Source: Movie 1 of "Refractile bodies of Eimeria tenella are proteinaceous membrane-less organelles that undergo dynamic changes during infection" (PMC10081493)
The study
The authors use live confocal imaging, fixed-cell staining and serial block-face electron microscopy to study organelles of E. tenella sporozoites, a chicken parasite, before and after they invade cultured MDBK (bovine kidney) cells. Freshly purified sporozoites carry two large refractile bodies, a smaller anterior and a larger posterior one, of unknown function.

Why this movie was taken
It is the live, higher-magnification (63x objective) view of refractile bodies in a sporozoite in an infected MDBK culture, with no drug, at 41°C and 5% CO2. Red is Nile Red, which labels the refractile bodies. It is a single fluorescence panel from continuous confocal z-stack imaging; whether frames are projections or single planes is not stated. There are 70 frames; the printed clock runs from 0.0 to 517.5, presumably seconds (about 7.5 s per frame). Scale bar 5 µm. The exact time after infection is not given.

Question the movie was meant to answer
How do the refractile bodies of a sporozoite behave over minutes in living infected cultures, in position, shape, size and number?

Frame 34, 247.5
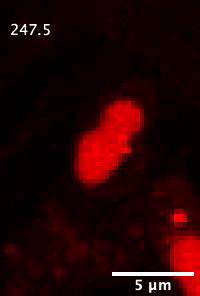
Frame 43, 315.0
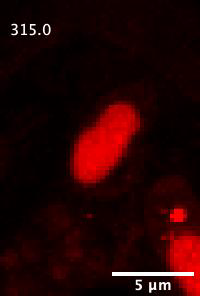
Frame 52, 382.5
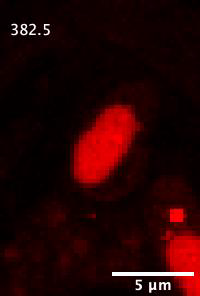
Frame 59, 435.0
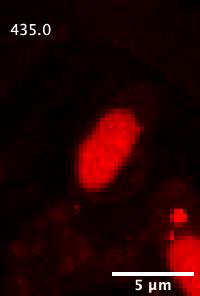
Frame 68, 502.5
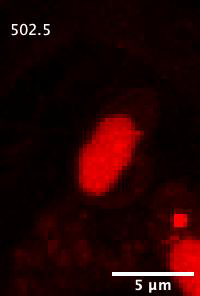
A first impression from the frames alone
Neck closure is fast but rounding nearly stalls: possible arrested coalescence. Frames: the neck reaches nearly the smaller body's width in about 40 s, yet the capsule is still nearly twice as long as wide about 305 s after the gap filled, and a step remains on one flank. Established: for simple viscous drops, neck growth and rounding are set by the same viscosity and surface tension, so a drop whose neck closes in tens of seconds should be nearly round after several such times. Inference: high viscosity alone may not explain both rates. An elastic or gel-like core, an outer skin or membrane, or confinement by the pellicle or nucleus could halt rounding. This separates explanations the notes left open.

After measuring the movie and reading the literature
Merged parasite droplet stays long, not round
In the one fusion filmed, the join between two large droplet-like bodies inside a chicken parasite fills within a minute or two, but the merged body is still a long capsule five minutes later and rounds ever more slowly; the larger body was already held elongated before fusion, so something, possibly the narrow cell around it, resists rounding.

What could not be tested comes first: this is one fusion in one sporozoite, with no second movie, no pellicle or nuclear marker and no volume data. The cause is therefore inferred.

Eimeria sporozoites carry two refractile bodies that merge after invasion. The first reader noticed that the join closes fast while the merged body hardly rounds. In 1 of 1 merger that is correct. The neck reaches 0.80 of the anterior body's width by 225 s and 0.91 by 270 s, yet at 517 s the body is still 1.8-1.9 times as long as wide. Volume and brightness are steady and three thresholds agree.

"Arrested" is too strong. Rounding slows about fourfold, to -0.05 per 100 s. A plateau near 1.6-1.7 fits better than decay to a sphere but rests on the late frames. The paper's Supplementary Figure 1D shows a nearly round single body at 5 h, so rounding probably completes later.

I compared the event with a Stokes-flow simulation checked against theory. Ten versions of the neck fit predict a final aspect ratio of 1.05-1.23; 1.88 is observed. A free, simple liquid drop is thus unlikely, as the reader inferred. But neck and elongation follow the same geometric path until about 270 s, so the two are not decoupled; the clock slows, and the neck fits already over-predict rounding slightly at 248 s.

The most useful clue precedes fusion. Over 27 frames the posterior body stayed elongated at about 1.36 with no consistent trend, while the anterior body was measurably rounding. A free posterior body should have nearly rounded in that time. Some restraint therefore existed before the bodies merged.

I favour confinement by the cell wall with the nucleus alongside, at about 55%. The posterior body's free flank lies within blur of the cell edge, and a compartment, probably the nucleus, fills the other side. Against this, the anterior body has slightly more clearance, and the cell as a whole looks wide enough for a sphere if the nucleus moved. A stiff or slowly yielding interior remains a real rival.

The paper calls merger complete in 20-40 s and measures cell shape, not body shape. Quick neck loss with slow rounding is already known for nucleoli. What is left is a modest new case, and a caution that "fused in 40 s" does not mean "relaxed like a free drop".

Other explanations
1. Viscoelastic, yield-stress or ageing interior, or a surface skin: about 25%. For: progressive slowing, and a posterior body that was static and non-round before fusion. Against: anterior body was rounding; EM in the paper shows no limiting membrane; round single bodies at 5 h. A body that yields slowly over hours is not excluded.
2. Slowly draining surroundings (cytoplasm, nucleus, cytoskeleton), eventual sphere: about 15%. For: human nucleoli behave this way; a sphere is reached by 5 h in the one example shown. Against: no drift in the posterior body before fusion. It blends into the leading account.
3. Free simple viscous drop: under 5%. Stokes simulation, equal viscosities, checked to within 1% of the known relaxation time. Ten neck fits give 36-57 s per µR/γ and predict final aspect ratio 1.05-1.23; observed 1.88. Even 100 s predicts 1.60; 150 s is needed to give 1.84. Against this test: the same neck fits also predict somewhat too much rounding by 248 s (1.97-2.16 versus 2.18), so some mismatch begins early; viscosity contrast was checked only by Hopper's exact equal-cylinder case.
4. Imaging or projection artefact: under 5%. Three thresholds, constant volume and intensity argue against; whether frames are single planes or projections is unknown, so the out-of-plane shape is unmeasured.

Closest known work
Nearest: PMC6879204 (passages opened), human nucleoli. The neck is discernible only for minutes while rounding takes hours (still rounding at 273 min), with nucleoplasm viscosity setting the time. Same: quick loss of the neck, slow rounding in a living cell. Differs: nucleus, hours, and no pre-fusion elongated partner in the passages read.
PMC10081493 (opened, source): same event; no body relaxation kinetics.
PMC8514506 (passages opened): in vitro droplets depart from the viscocapillary fusion time because of shear relaxation; unconfined, 0.03-1.8 s.
PMC8613291 (passages opened): simulated chromatin network retards nucleolar coalescence; barrier to merging, not late rounding.
PMC9898560 and PMC11862009: search openings only.
Left as new: the measurement in a refractile body, and the static elongated posterior body beside a rounding anterior one. No Eimeria paper with merger kinetics was found.

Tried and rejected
"Neck closure and rounding are decoupled": at equal neck/anterior ratio, observed and simulated aspect ratios agree to about 0.02 up to 270 s, so both follow the ordinary geometric path early; the mismatch is in the clock. Neck at the small body's width is only part-way to round: Hopper's case with neck 0.7 of final radius still has length/width 1.76.
"Arrest": late slope remains slightly negative, and Supp Fig 1D shows a round single body at 5 h; not shown.
Flank step: a small bright spot sits at that shoulder late in the movie, so it is weak evidence.
"The anterior body is round because it has room": dropped; its margins are only 0.55-0.8 µm, and it was still rounding before fusion.
Not usable: ratio matching after about 290 s (saturates), one length outlier at threshold 80, cell length from faint signal (adjoining host material), absolute simulated length (about 0.5 µm short of the data).
Not run: unequal-viscosity axisymmetric simulation; viscoelastic or confined simulation.

